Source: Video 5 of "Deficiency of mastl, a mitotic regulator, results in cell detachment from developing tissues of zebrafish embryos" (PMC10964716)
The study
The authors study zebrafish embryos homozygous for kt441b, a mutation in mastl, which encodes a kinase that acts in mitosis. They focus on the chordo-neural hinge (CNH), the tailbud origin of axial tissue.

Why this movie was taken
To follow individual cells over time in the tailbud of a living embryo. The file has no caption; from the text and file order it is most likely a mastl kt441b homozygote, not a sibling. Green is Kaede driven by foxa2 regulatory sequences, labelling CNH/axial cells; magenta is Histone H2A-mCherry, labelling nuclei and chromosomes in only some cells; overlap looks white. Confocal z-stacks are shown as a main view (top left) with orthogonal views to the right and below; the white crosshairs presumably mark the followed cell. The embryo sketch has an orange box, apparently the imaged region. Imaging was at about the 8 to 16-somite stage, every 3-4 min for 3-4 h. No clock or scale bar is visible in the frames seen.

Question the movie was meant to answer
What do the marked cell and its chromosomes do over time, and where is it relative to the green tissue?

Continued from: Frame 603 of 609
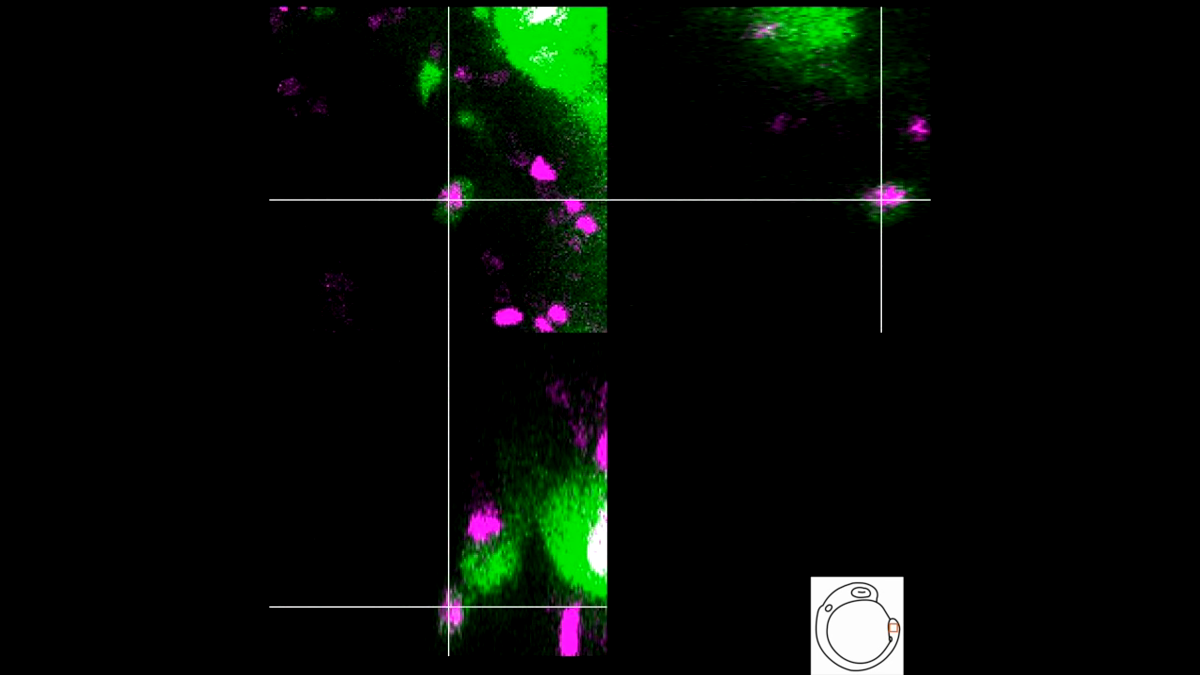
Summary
In the zebrafish tailbud, the CNH feeds cells into midline axial tissue. In other systems, Mastl restrains PP2A-B55 so that Cdk1 substrates stay phosphorylated until chromosomes separate. At the start, the followed cell's ragged chromatin lies at the lateral edge of the Kaede-labelled mass. From about 20 min (frame 61) it narrows into a bar that lasts about 40-50 min while the cell becomes distinct at the flank. At about 1 h (frames 191-203) a second, smaller set separates along the stretched cell body; by about 70-95 min (frame 241) there are two Kaede-positive bodies, with chromatin pieces trailing between them. The film then follows the larger daughter. It rounds up, keeps compact bar-shaped chromatin for roughly 30-45 min, briefly meets its sister again (frames 303-311), and opens a rounder, uneven nucleus from frame 361. It slides along the flank and deeper, sending out lobes. By about 3-4 h (frame 603) it is alive, detached and not dividing again. A slow, probably unequal division that yields two separate cells is the best reading.

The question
The movie largely answers this. The marked cell does divide. Its chromatin holds a plate-like bar, separates slowly into unequal-looking sets with trailing pieces, and the cytoplasm then splits. A companion film shares the same marked cell until frame 221 and then follows the other body, which supports the two being sisters. Whole mitoses average 21 min in wild-type zebrafish tail cells at 24 hours [PMC4527282], so the bar stage alone is prolonged. Cultured Mastl-null mouse cells show misaligned chromosomes and anaphase bridges but do not complete cytokinesis [PMC5025047]; this cell's cytoplasm separates. In position, the cell goes from the axial border (frame 1), through a stretched, perhaps tethered state (frames 161-211), to a daughter isolated beside the core (frames 303, 411 and 603) that keeps weak Kaede. Whether it crawled out, lost adhesion or was left behind is not resolved. H2A in single planes cannot prove unequal DNA content, and without a matched sibling film the delay cannot be attributed to mastl.

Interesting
1. Chromatin pieces trail between the separating sets (frames 231-251), and the daughter's nucleus later looks lobed (frame 401). Lagging chromosomes may leave irregular nuclei or micronuclei. Confidence is high that the cell divides, moderate for lagging chromatin. Imaging every 30 s with kinetochore and nuclear-envelope reporters, in mutants and siblings, would test this.

2. The sisters take different positions. The followed daughter ends isolated, while in the companion film the sister stays close to the axial border. Other Kaede-positive bodies also lie outside the core (frames 431, 551 and 603). Faulty division might help cells leave the axial tissue, or normal tailbud rearrangement might scatter them. Confidence is moderate for the positions, low for the cause. Tracking photoconverted sisters in mutants and siblings, and transplanting mutant cells into wild-type hosts, would test this.

3. The daughter extends lobes while its chromatin is still compact (frame 303) and goes on doing so after its nucleus rounds (frames 517 and 603). Motility may resume before mitotic exit is complete, or these may be blebs. Confidence is moderate for the lobes, low for their cause. A membrane and F-actin reporter with a Cdk1-activity sensor would test this.

